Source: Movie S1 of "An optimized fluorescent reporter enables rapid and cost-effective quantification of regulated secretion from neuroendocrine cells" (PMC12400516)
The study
The authors build red fluorescent reporters for regulated secretion by fusing neuropeptide Y (NPY), a soluble cargo of secretory granules, to different Cherry proteins. They test them in cultured neuroendocrine cells with plate-reader assays and microscopy.

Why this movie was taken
It is a live-imaging test of one reporter, NPY-sfCherry3c, transiently transfected into INS-1 832/13 rat insulinoma cells. There is a single greyscale panel, 45 by 45 pixels, showing part of one cell; brightness is NPY-sfCherry3c fluorescence. TIRF microscopy (60x, 1.49 NA) excites only a thin layer next to the coverslip. Frames are 200 ms apart, 150 in all, about 30 s. The first 5 s (about 25 frames, label "Basal") are in basal KRB buffer (5.4 mM KCl, 1.5 mM glucose); the next 25 s (label "High K+") are in high-potassium KRB (40 mM KCl, 1.5 mM glucose), which depolarises the cell. No clock or scale bar is visible in the first and last frames; the pixel size is not given.

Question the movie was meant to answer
How does the reporter signal near the cell surface behave in basal and in high-potassium buffer, and does it differ between the two?

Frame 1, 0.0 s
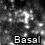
This insulinoma cell stores peptide cargo in dense-core secretory granules, and the NPY-sfCherry3c it makes should be sorted into their lumen along with insulin. TIRF lights only the cytoplasm within roughly 100-200 nm of the coverslip, so the discrete spots are probably single granules at or near the plasma membrane, the pool best placed to fuse. The brightest, elongated structure near the middle is too large for one granule; it is probably several crowded together, though a larger cargo-filled compartment is possible. Dimmer spots may hold less reporter or lie deeper in the cytoplasm.

In beta cells at 1.5 mM glucose, KATP channels stay mostly open and hold the membrane near rest, so voltage-gated calcium channels are largely shut and SNARE-primed granules seldom fuse. Raising potassium to 40 mM depolarises the cell directly, without glucose metabolism; calcium entry, sensed by synaptotagmins, should then trigger fusion. A fusing granule would lose its spot as cargo escapes. Any flash from neutralisation of the acidic lumen should be small: split sfCherry3C has a pKa near 5.0, close to mCherry (PMC6749000), and NPY-mCherry granules in these same cells fused by sudden loss without the flash that NPY-mEGFP often gave (PMC4474633). A missing flash would therefore not rule out fusion, although movement out of the thin lit layer could also dim a spot.

For now the cell is in basal buffer with many granules loaded near its surface; one frame cannot show whether any are moving or fusing.

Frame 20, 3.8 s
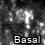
The cell holds nearly all of its near-surface granules in place through most of the basal period, as expected if calcium channels are mostly shut and primed granules rarely fuse. The bright granule below the central cluster, the one to its left and the group to its right all persist for 3.8 s, and none disappears abruptly or spreads a cloud. Their small shifts are largely shared, so they suggest slight drift of the cell or stage more than transport. Staying put for seconds fits granules docked at the membrane or caged by cortical actin, though neither is labelled here.

At about 0.8 s every granule in the field softens at once and only slowly sharpens again, which points to a slight focus change and not to a response of the cell. The dim cargo patch beside the cluster loses its outlines, a faint spot near the upper left fades and the left-hand granule dips at that same moment, so none of these is evidence of release; the left-hand granule later regains its signal. The two granules flanking the cluster appear joined to it for the same reason, and their compartments need not have fused.

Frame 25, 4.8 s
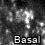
The cell ends its basal period with its near-surface granules still loaded: over this last second the bright granule below the cluster, the one to its left and the group to its right all keep their places and their NPY-sfCherry3c. None flashes or spreads a cloud, so no fusion is evident in about 5 s. That fits low calcium entry at rest, but so short a window in one patch of cell would also miss a low rate of spontaneous fusion.

The central structure narrows and fills in along its length from frame to frame, which slightly favours several crowded granules over one continuous compartment, though noise could carve similar gaps. The dim cargo patch beside it changes texture in every frame without a net gain or loss, so its earlier graininess was probably mostly noise rather than granules moving. The left-hand granule ends slightly dimmer, within its usual flicker. This stable pool is the baseline for the depolarisation about to begin.

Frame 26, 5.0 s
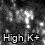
The cell has just been switched to 40 mM potassium, and its granules have not visibly responded: in this first frame the bright granule below the cluster, the one at the far right and the central cluster all keep their NPY-sfCherry3c, with no flash or spreading cloud. Raising external potassium from 5.4 to 40 mM should shift the potassium equilibrium potential from roughly -85 to -35 mV, enough to open voltage-gated calcium channels. In beta cells, channel opening takes milliseconds and primed granules can fuse within a few hundred milliseconds, so the delay here may be mostly buffer exchange. Equally, this patch may hold few granules primed beside calcium channels.

The dim granule below the bright one looks weaker and drawn out, but the new caption overlaps it, so its loss cannot be read as fusion. Texture changes in the cluster and the dim patch beside it stay within their basal flicker.

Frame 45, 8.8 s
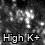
The cell has spent nearly 4 s in the high-potassium period without any evident fusion: the bright granule below the cluster and the one at the far right keep their places and their NPY-sfCherry3c, and no bright granule is abruptly lost. Calcium channels should open within milliseconds of depolarisation, so either the potassium has yet to reach this patch in full or its granules are not primed beside channels.

Granules across the whole field look crisper again, continuing a recovery of focus that began in basal buffer and runs through the switch without a step, so this sharpening should not be read as a response to potassium. The two granules on the cluster's right flank part from it once more, as they were in the first frame, and the lower segment thins and becomes lobed; both are what crowded granules would show when resolved, but sharper focus alone explains their timing. In the dim patch alongside, a compact spot stands out over about 2 s below a sharpening arc. A granule may be moving closer to the membrane there, though focus could explain much of this too.

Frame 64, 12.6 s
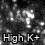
The cell begins to rearrange cargo near its membrane, while its brightest granules stay loaded. In the dim patch, the compact spot that built up earlier holds until 11.0 s, then fades into weak, patchy signal by 11.4 s. Over the same interval faint cargo appears between it and the cluster's lower lobe, peaks near 12 s and fades. Calcium-triggered fusion could empty a granule this fast, but signal moving in next door makes sideways slipping, or shifting of overlapping dim granules, at least as likely.

Above it, another granule creeps toward the cluster in small, same-direction steps and ends against its upper arm, moving well beyond the slight drift shared by its neighbours. This suggests slow transport or loosened tethering, perhaps through calcium-driven cortical actin remodelling, which is not imaged here.

At the lower right, a granule brightens over about 2 s, most likely by settling closer to the membrane. In a related beta-cell line, 40 mM potassium raises both granule arrivals and departures through calcium entry (PMC9478610), so such turnover could belong to the response; basal-like mobility could still explain it.

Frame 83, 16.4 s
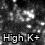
The cell now loses cargo from individual near-surface granules, the strongest sign yet of exocytosis. The lower granule of the left-hand pair goes first, falling between 12.6 and 13.2 s and staying weak. A dimmer granule at the lower left then vanishes within 0.2 s, at 14.0 s. The lower lobe of the segment hanging from the central cluster stays bright through 14.8 s, is dim at 15.0 s and gone by 15.2 s, while the lobe above it and the bright granule below stay loaded. That selective loss argues against defocus or bleaching and confirms that at least this segment held separate compartments.

Calcium-triggered fusion through a pore wide enough to release NPY-sfCherry3c is probable for the two fastest losses, since both granules had stayed in the lit layer since the start. The lack of a clear flash weighs little against it with an acid-tolerant reporter, and a cloud could disperse between frames. Rapid retreat remains possible, because high potassium also speeds departures from the membrane in related beta cells (PMC9478610).

In the upper part of the dim patch, a granule brightens to about 13.8 s, then fades into patchy signal by 16.4 s, slowly enough to suggest movement. These staggered losses fit asynchronous fusion of granules differing in priming or distance from calcium channels.

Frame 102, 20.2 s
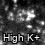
The cell shifts cargo among its near-surface granules, with no clear release in this interval. The granule at the outer end of the cluster's upper arm is bright until 17.2 s and leaves its place by 17.8 s, but a small spot appears just above it in the same frames and lasts about 2 s. Loss at one place matched by gain next door fits a granule slipping sideways, and partly out of the lit layer, better than fusion.

In the dim patch, a compact spot forms from about 18.2 s and persists to 20.2 s, suggesting a granule approaching the membrane, perhaps refilling the near-surface pool. Cargo also bridges the lower lobe to the main cluster from 19.0 s; granules crowding together explains this without their fusing to each other.

The lower granule of the left-hand pair regains a little signal but stays well below its level before 12.6 s. Its earlier fall was therefore a lasting change and not noise; partial release, retreat with partial return, or a different granule arriving would all fit. The bright granule below the cluster stays loaded, so any response remains selective.

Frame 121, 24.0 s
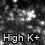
The cell now probably fuses a granule at the site below the cluster, which had stayed loaded since the basal period. At 20.6 s the site briefly brightens, its left side by roughly a quarter to a third, and by the next frame, 0.2 s later, most of the left side is gone while a dimmer granule remains on the right. This is the only such brightening followed by abrupt loss at a bright granule in the movie, and the far-right granule does not share it. It fits fusion, with a small flash as the acidic lumen neutralises and then release too fast to leave a cloud, because split sfCherry3C has a pKa near 5.0 (PMC6749000) and should brighten only modestly. A granule nudged closer to the coverslip just before leaving is possible, as one frame carries the flash. The remainder, offset to the right and steady to 24.0 s, suggests that two granules overlapped and one emptied, more than partial release from one.

The lower-right granule spreads into a drawn-out shape from about 21.2 s but keeps most of its cargo until about 23.4 s, more like movement. Cargo stands at the outer end of the cluster's upper arm again by 20.8 s and persists, so a granule returned or another arrived. In the dim patch, the recently formed spot fades, while signal beside the lower lobe condenses by 22.0 s, suggesting continued granule turnover near the membrane.

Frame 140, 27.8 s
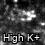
The cell now loses the remaining cargo from the site below the cluster, a second abrupt loss in the same place. After the drop at 20.8 s, the site holds a steady signal through 27.2 s, dips slightly at 27.4 s and is almost at background by 27.6 s, while the cluster and the far-right granule stay bright. Because the earlier loss took the left side and left a granule on the right, two neighbouring granules fusing in turn under sustained calcium entry is the simpler account; one granule whose pore resealed and later reopened is less likely. This second loss has no brightening before it, so quick retreat from the membrane is still possible, though its speed after more than 20 s in the lit layer suits fusion.

The far-right granule shifts slightly in the same few frames but keeps its cargo. In the dim patch beside the lower lobe, the condensed spot brightens by 27.2 s and persists, probably a granule settling closer to the membrane as others leave. The upper granule on the left instead fades over several seconds, more like slow movement or bleaching than release. Cargo briefly fills the cluster's lower junction, then separates into lobes again, which favours neighbouring granules shifting over their fusing together.

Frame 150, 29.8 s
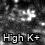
The cell ends the movie without another clear granule loss, and the site below the cluster stays near background for these last 2 s. That lasting absence strengthens the case that its granules emptied or left, and argues against a brief flicker, but still cannot separate fusion from retreat for the final loss.

Within the cluster, the upper-middle granule extends away from the cluster's centre from about 28.4 s and forms a drawn-out arm by 29.4 s, while its left-hand neighbour separates as a compact spot. Loaded granules are probably shifting against each other in the lit layer. The spot beside the lower lobe and the far-right granule persist, so any response remains selective.

Overall, this patch shows no clear loss at rest and about five staggered losses from nearly 8 s into high potassium, most of them abrupt and one preceded by a brief brightening, consistent with depolarisation-triggered exocytosis. With so few events and a basal window five times shorter, it cannot alone establish a rate difference.

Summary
Insulinoma cells store peptide cargo in dense-core granules; calcium entry after depolarisation triggers granule fusion and cargo release. TIRF shows NPY-sfCherry3c mainly in granules near the plasma membrane. From 0 to 4.8 s, in basal buffer, the bright granules kept their cargo and places, apart from slight shared drift and a field-wide focus softening from 0.8 s. High potassium began at 5.0 s, yet no clear lasting loss of a long-resident granule followed until 12.6-13.2 s, when the lower granule of the left-hand pair dimmed. A dim lower-left granule vanished at 14.0 s, and the lower lobe of the segment hanging from the central cluster disappeared between 14.8 and 15.2 s. The site below the cluster flashed at 20.6 s and lost its left side by 20.8 s, then lost the rest at 27.4-27.6 s and stayed near background to 29.8 s. Meanwhile the far-right granule and most of the cluster stayed loaded, and a spot formed and persisted beside the lower lobe. Depolarisation-triggered exocytosis of a few granules is the likeliest explanation, but retreat from the membrane is not excluded.

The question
The movie answers it partly. In basal buffer, reporter granules are stable: none of the bright ones is clearly lost between 0.0 and 4.8 s. In high potassium, a few granules lose signal at different times, most within 0.2-0.4 s (14.0, 15.0-15.2, 20.8 and 27.4-27.6 s; more slowly at 12.6-13.2 s), while neighbours persist, which argues against bleaching or general defocus. So the behaviour does appear to differ, in the direction expected for regulated secretion. Only the 20.6 s event shows a brief flash before loss, and none leaves a visible cloud. Missing flashes count little against fusion: split sfCherry3C has a pKa near 5.0 (PMC6749000), and NPY-mCherry fused without flashes in the same cell line (PMC4474633). Some losses could instead be departures, which 40 mM potassium also increases in MIN6 beta cells (PMC9478610). If five such losses fell at random over 30 s, none would land in the first 5 s about 40% of the time, so this single patch cannot establish a difference in rate.

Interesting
1. The first lasting losses come about 8-10 s after the switch. Slow buffer exchange, or few granules primed near calcium channels, could explain this. My confidence is low, because so few events make the delay uncertain. Calcium imaging with a dye marking buffer arrival would separate these.

2. The site below the cluster loses cargo in two abrupt steps about 7 s apart, the first taking its left side after a one-frame flash. Two neighbouring granules probably fused in turn; one pore that resealed and reopened is less likely. The steps are clear, but the flash rests on one frame and the mechanism is uncertain. A pH-sensitive lumenal reporter imaged faster, alongside a granule-membrane marker, could test it, with super-resolution to detect overlap.

3. Cargo reappears in places, notably beside the lower lobe from about 22 s to the end, while cluster granules shift and one at the upper arm slips sideways. Newly arriving granules may be refilling the near-surface pool, perhaps helped by actin remodelling. Confidence is low to moderate, since focus changes could contribute. Longer basal recordings, granule tracking with labelled actin, and calcium-channel block would test this.

